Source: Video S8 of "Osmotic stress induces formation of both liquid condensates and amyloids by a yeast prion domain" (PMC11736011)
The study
The authors put fluorescently tagged versions of the translation termination factor Sup35, or parts of it, into budding yeast, expose the cells to high-osmolarity solutions, and use fluorescence microscopy to examine the assemblies the protein makes. Earlier work showed that Sup35 can form liquid condensates or solid amyloids.

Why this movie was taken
It follows individual cells through prolonged osmotic stress without deliberate overproduction of the protein. The cells are living Saccharomyces cerevisiae, sup35-ΔNM, without pre-existing prions ([psi- pin-]). They express the Sup35 prion domain (Sup35N) of a distantly related yeast, Ogataea methanolica, fused to YFP, from a copper-inducible promoter with no extra copper added. They are kept in 1 M KCl. Green is the YFP-tagged protein; there is no other marker. Single panel: a small square field within a black border. One frame per 10 min, for a total of 150 min. No clock or scale bar is visible in the frames supplied.

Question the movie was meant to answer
What happens to the distribution and form of the YFP-tagged protein in individual cells during continued osmotic stress at this expression level, and when?

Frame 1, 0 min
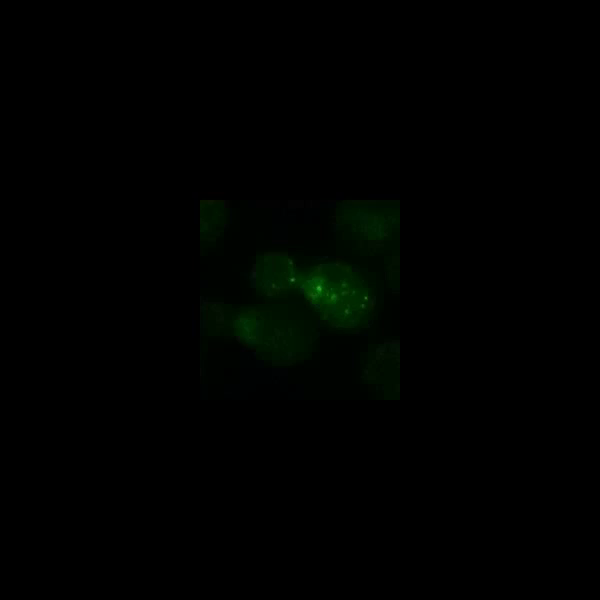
These budding yeast carry YFP fused to the Sup35 prion domain of *O. methanolica*, a sticky, low-complexity segment that can condense into liquid droplets or lock into self-templating amyloid. Their own Sup35 lacks its N and M regions, so translation termination can continue without a native prion domain to co-assemble with the reporter. Being [psi- pin-], they should also lack an inherited prion template. Without added copper the promoter should make only moderate amounts of the fusion. In hyperosmotic salt, yeast are known to shrink at once, concentrating the cytoplasm, and then to recover volume gradually (PMC3835318), helped by glycerol made through the HOG pathway. The experiment asks whether sustained stress assembles this protein, and whether the assemblies persist, merge, dissolve or change form.

Assembly has already begun in some cells. The brightest cell holds several small, separate foci, and its soluble pool and most prominent focus are strongest at the end that tapers toward a smaller, dimmer cell. That smaller cell, probably its bud, has a few foci of its own, and its dimness may come from being thin or out of focus rather than from lower expression. The pair below, also a large body joined to a small one with its pool strongest near the junction, is essentially diffuse. Pairs therefore differ in expression or in readiness to assemble, although focal plane may hide some foci. Small, scattered puncta suggest many independent nucleation events, probably condensates, but one image cannot distinguish liquid from amyloid.

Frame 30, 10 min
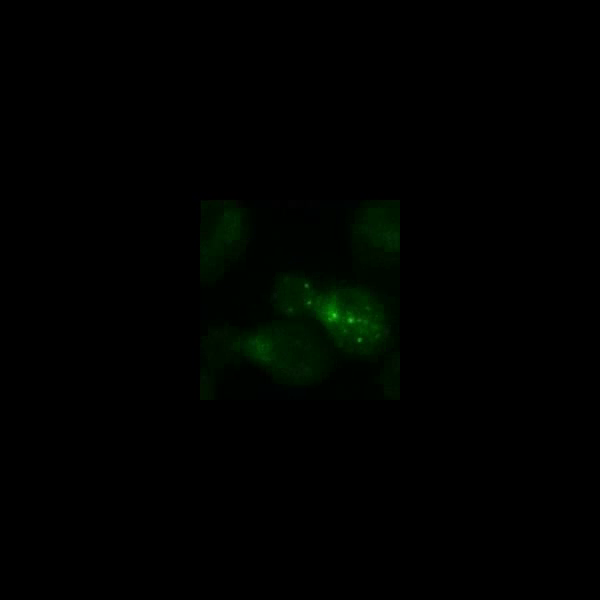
Condensed and soluble fusion protein still coexist, and much of the assembly pattern survives ten minutes of continued stress. The probable bud keeps its three foci in nearly the same arrangement while the whole group of cells drifts together, so these assemblies are long-lived and probably confined, perhaps by a crowded cytoplasm or by attachment. Persistence alone does not make them amyloid.

In the mother, the focus near the neck and another deeper in now stand out more strongly, while the paired foci near the far edge have faded or moved. Small assemblies may be exchanging protein, fusing or moving in depth. No merger was captured, and a change of focus could produce the same shift. The diffuse pool around the neck-end focus is brighter, but several other cells brighten in step, so this need not be new protein; assembly has at least not visibly depleted the soluble protein. The lower pair remains largely diffuse, so the difference between pairs persists under the same stress.

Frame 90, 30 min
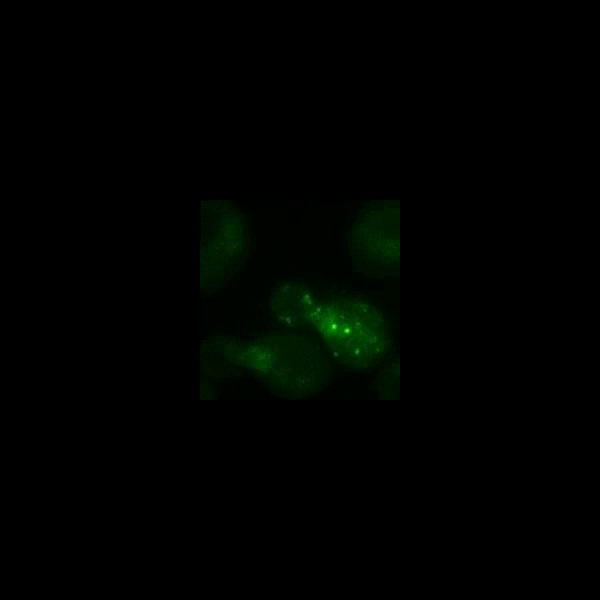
Assemblies are both persisting and slowly increasing in number, while the soluble pool shows no obvious depletion. In the mother, the two main foci became brighter and more compact by 20 min and remain separate at 30 min, although the gap between them has narrowed slightly. They may be recruiting protein from the soluble pool, but movement into focus could also sharpen them. A third focus simply follows the cell's drift, and a faint new one appears at the cell edge, by nucleation or by moving into view.

The probable bud's single spots now look like small clusters. Its assemblies may have gathered without rounding into one, which would suit sticky or solid particles better than freely fusing droplets, though slow fusion remains possible. The focus at the bud's neck has shifted toward the mother and dimmed, while another appears just inside the mother's tapered end. An assembly may therefore be passing through the neck, which would mean the two share cytoplasm, but two separate bodies would look the same.

The lower pair remains mostly diffuse, with faint specks too weak to call assembly.

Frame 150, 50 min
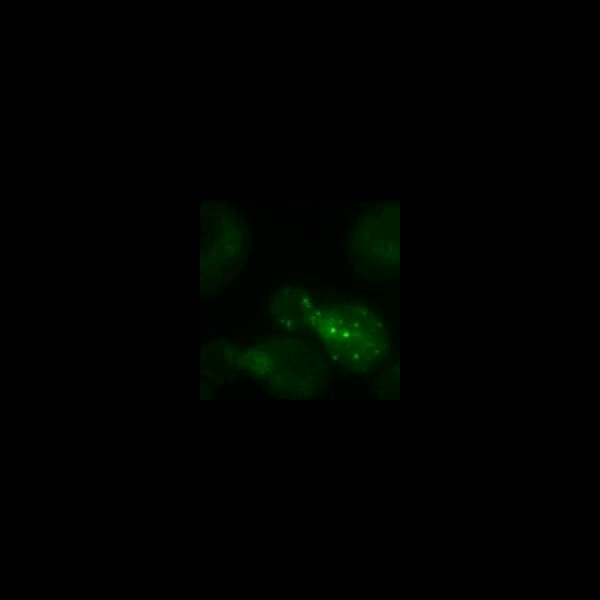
The assemblies now look nearly arrested: most persist as separate bodies while a few weaker ones emerge. In the mother, the two dominant foci keep almost the same gap from 30 to 50 min, so their earlier approach has nearly stalled short of fusion. Most other foci simply follow the cell's drift. Slow coarsening and little relative motion suggest the assemblies are caged by crowded cytoplasm, anchored, or gel-like or solid; none of these requires amyloid. Crowding is credible at this salt strength, since a cytoplasmic kinase diffuses about 25-fold more slowly in yeast at 0.8 M NaCl (PMC3835318).

Deeper in the mother, a faint focus became more distinct by 40 min and stayed so, and another appeared at the far edge, faint at 40 and clearer at 50. Each may be growing by recruiting soluble protein or coming into focus. The large foci do not brighten further, and the diffuse pool remains.

The probable bud's clusters persist without rounding into single bodies. In the lower pair any specks stay near the limit of detection, so no clear assembly has formed there.

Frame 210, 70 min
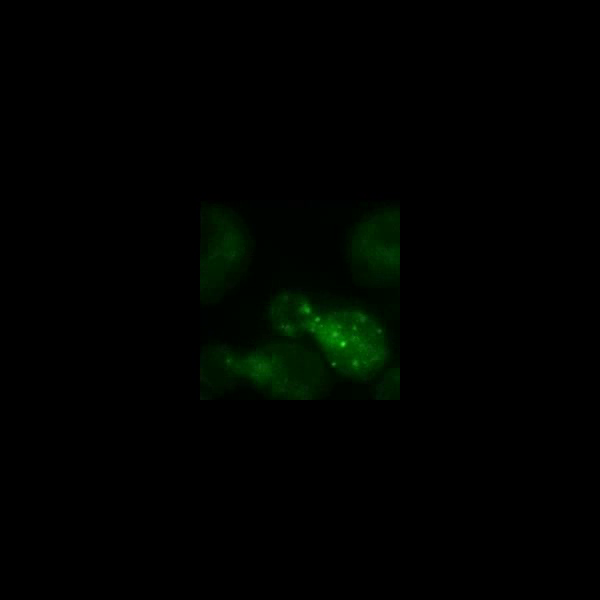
The assemblies are less rigidly caged than I suggested at 50 min. The mother's two dominant foci swing steadily around each other with little change in their gap, turning by about 30 degrees from 50 to 70 min, while most others only follow the cell's drift. They may sit on a common moving structure, such as an organelle. The focus nearer the neck dims by 60 min and further by 70, without clear brightening of its partner, so dissolution or movement out of focus is likelier than fusion.

In the probable bud, the separate spots of the cluster facing the mother give way to one broader body by 70 min. They may be slowly coalescing, although blur could merge them; its other cluster stays granular.

The smaller cell of the lower pair shows its first distinct focus at 70 min, near its junction with the brighter cell body, where there was only a faint speck at 50 and 60. Assembly may be starting there late. Diffuse signal rises by about a third in every measurable cell at 70 min: continued synthesis is possible, but so simultaneous a step also fits an imaging shift. Soluble protein is clearly not exhausted.

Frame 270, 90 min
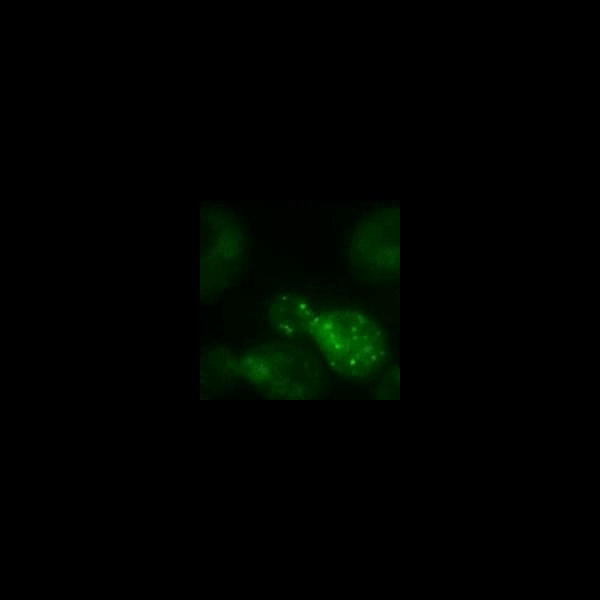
Foci keep accumulating in the mother, but no fusion is visible. By 80 min a focus has emerged toward its far edge, and it persists at 90 beside a fainter, hazy one. A hazy focus deeper in the mother sharpens into one of the brightest, while others along the edges fade. Growth by recruiting soluble protein is plausible, though movement through the focal plane could explain this mix of gains and losses. Soluble protein remains plentiful.

The two dominant foci continue to swing as a pair at about the same spacing, although both are now dimmer, the neck-side one barely visible. This keeps a shared moving structure possible. A separate, broad focus has come up nearer the neck, either newly assembled or newly in view.

The probable bud's broad body resolves again into one strong and one weak spot, so blur, rather than coalescence, probably explains 70 min. Its other cluster brightens as an irregular chain, suggesting sticky or gel-like assemblies that adhere without rounding up.

The late focus in the lower pair's smaller cell weakens by 80 min and is barely detectable at 90, so it may have dissolved or slipped out of focus. Another weak focus now shows in the larger cell near the same junction, so this pair is not entirely without assemblies.

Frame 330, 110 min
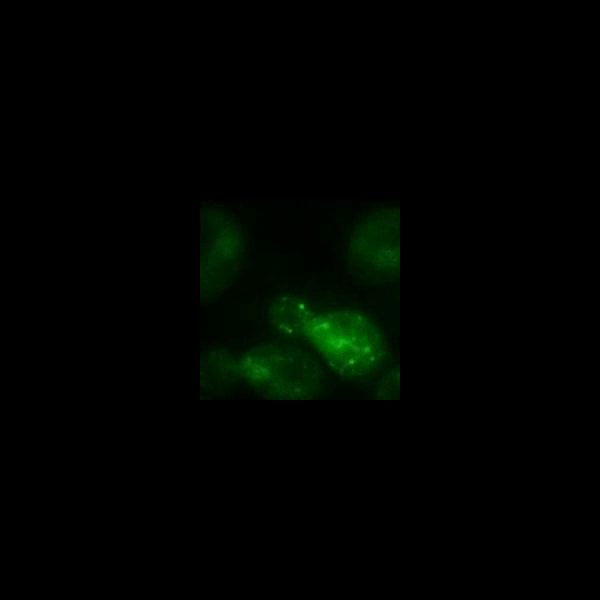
Some of the assemblies in the mother are changing form, from compact foci to elongated, fibre-like structures. By 100 min, a branching streak lies midway along the mother where the deeper of the dominant foci sat, and it persists at 110. The broad focus near the neck is compact at 100 but has a straight tail toward the bud by 110, and a bright focus deeper in the mother gains a faint tail. Surface tension would round a liquid droplet, so such extensions favour solid, directional growth, as expected if fusion protein is adding to amyloid fibre bundles. Alignment along cytoskeleton or membranes, or aligned neighbouring foci, remains possible without an amyloid-specific test.

Several small foci in the mother and around the neck fade meanwhile. They may be supplying the fibres, or leaving focus. Compact foci and abundant diffuse protein remain, so conversion is partial.

The probable bud's chain now looks like a thin line tipped by a bright spot, so early fibre formation joins gel-like clustering as an explanation for my 90 min reading.

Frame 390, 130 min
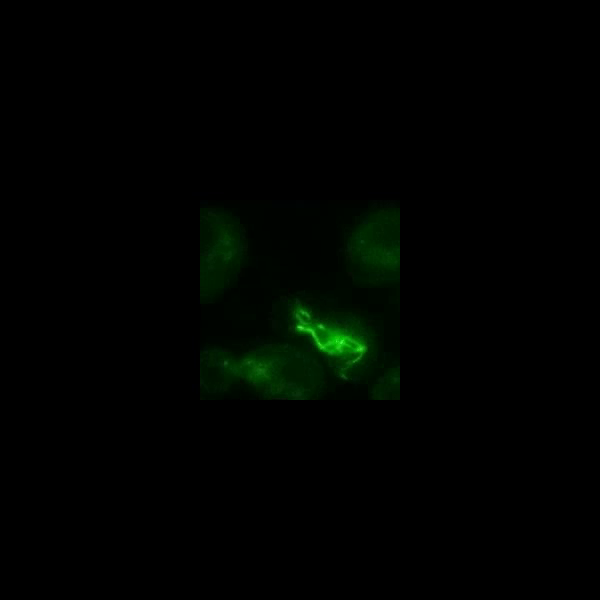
The fusion protein in the mother has abruptly switched from foci plus soluble pool to a branched fibre network. By 120 min bundles meet at the branching streak seen at 110, its probable seed. The focus that grew a tail near the neck survives as a bright spot on one strand, and a side strand runs through the other tailed focus, so some foci were probably built into the network while most of the rest vanished. The mother's diffuse signal falls by about a third by 120 and by more than half by 130, whereas other cells lose only about a tenth. The pair's total signal, compared with other cells, stays nearly constant, so fibres form from protein already present. A long lag followed by rapid growth and depletion suits nucleation-limited, self-templated amyloid polymerisation. Amyloid is now the likeliest reading, though untested; overproduced *S. cerevisiae* Sup35N-YFP in [PIN+] cells makes similar intertwined filaments, read as amyloid (PMC13566377). By 130 the main bundles brighten along the same paths, so growth has moved from laying out the network to thickening it.

The fibres also run through the neck into the bud, whose foci weaken by 120 and are gone by 130. Its soluble signal falls in parallel with the mother's, so the two probably share cytoplasm.

The other cells remain mostly diffuse and form no fibres, although the focus in the lower pair's smaller cell returns, near the junction. The same stress alone does not set the timing; rare nucleation may do so, though protein level also differs between cells.

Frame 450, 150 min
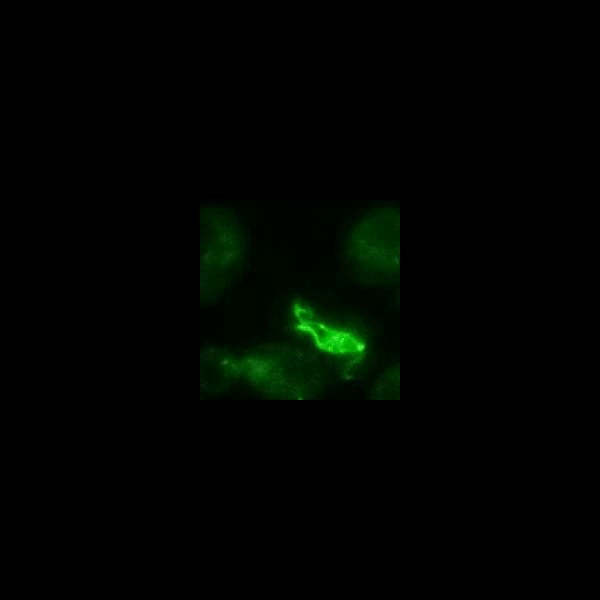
The fibre network is being rearranged more than enlarged by 140 min. The gaps between the mother's bundles fill in until individual strands are hard to resolve, and a dense knot stands out at the far tip where bundles meet. In the bud the open loop becomes a thicker hook, while the mother's thin side strand dims. Lateral bundling, bending and fibres moving through focus could all do this. The whole field is brighter at 140, and compared with the other cells the pair has gained no signal and its main bundles are no brighter, so further recruitment of protein is not shown. Little soluble signal was left at 130 to feed growth, which would suit a slowing reaction. The fibre path through the neck persists.

The dark gap near the neck remains, perhaps an organelle the fibres skirt.

The 150 min image repeats the 140 min one, so it cannot show whether the network has reached a plateau. The other cells form no fibres, but they are not wholly diffuse: the focus in the lower pair's smaller cell is now at its clearest, another lies near the junction in the larger cell, and one more shows at the lower cell's edge. Fibre conversion is therefore confined to one connected pair, with amyloid likely but untested.

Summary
The Sup35N-YFP fusion can stay soluble, gather into small foci or grow as fibres, and one connected pair, probably a mother and her bud, passed through all three. At 0 min both cells already held separate foci within a soluble pool. Through 90 min many foci persisted while others appeared, faded or shifted, without an unambiguous fusion and without depletion of the pool. Some of this turnover may be movement through the focal plane. Elongated structures emerged at 100–110 min, and by 120 min a branched network crossed the neck. Soluble signal fell by more than half in both cells by 130 min while other cells lost only about a tenth, and the pair's total signal relative to those cells hardly changed. The fibres therefore formed mainly by redistribution of protein already present. Bundles thickened to 130 min; at 140 the network filled in without a clear gain of protein, and the 150 min image repeats the 140 min one. A long lag, then rapid growth and depletion, suits nucleation-limited polymerisation in which fibre ends capture soluble protein. Amyloid is the likeliest reading, but was not tested here. Other cells stayed mostly diffuse with weak foci, so stress alone did not dictate conversion.

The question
The movie answers partly. In one connected pair, distribution changes clearly from many small foci with a soluble pool (0–90 min), through the first elongated forms (100–110 min), to a fibre network by 120 min that persists to 140 min, the last independent image. The 110 and 120 min frames bracket the main switch; depletion continues to 130. In the other visible cells the protein remains largely diffuse and forms no fibres. The movie does not establish whether the foci were liquid, whether the fibres are amyloid, or how far foci became fibres rather than dissolving to feed them. It starts with foci present and has no unstressed control, so it cannot show that stress caused either state.

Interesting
1. The network runs through the neck, and foci and soluble protein disappear from mother and bud together. A fibre could spread conversion across shared cytoplasm and perhaps hinder division. I am confident of the continuous path and fairly confident of shared cytoplasm, because the two pools fell in parallel. Photobleaching one cell, with membrane and septin markers, would test it.

2. The branching streak arose where one of two dominant foci had sat, and bundles later met there. Two other foci grew tails at 110 min and lay on strands at 120. Foci may therefore nucleate fibres or be built into them, although alignment or chance overlap is possible; my confidence is moderate. With overproduced Sup35 in [PIN+] cells, lines grew from one dot near the vacuole while other dots disappeared (PMC4287349), a similar pattern in a different setting. Faster z-stacks with FRAP would follow the transition, and an amyloid dye plus SDD-AGE would test the product.

3. The converting pair included the brightest cell. Rare nucleation may set the timing, but higher protein concentration may also have raised its odds; one event cannot separate them. In the study's companion movie of overproducing cells (Video S6), fibres are already visible by 30 min in more than one cell, which favours a role for dose. Tracking many cells across copper doses, with initial YFP measured, would test it. A focus near the lower pair's neck, distinct at 70 min, weak from 80 to 110, and clearest at 140, shows that this pair assembles protein without converting to fibres in the time recorded.

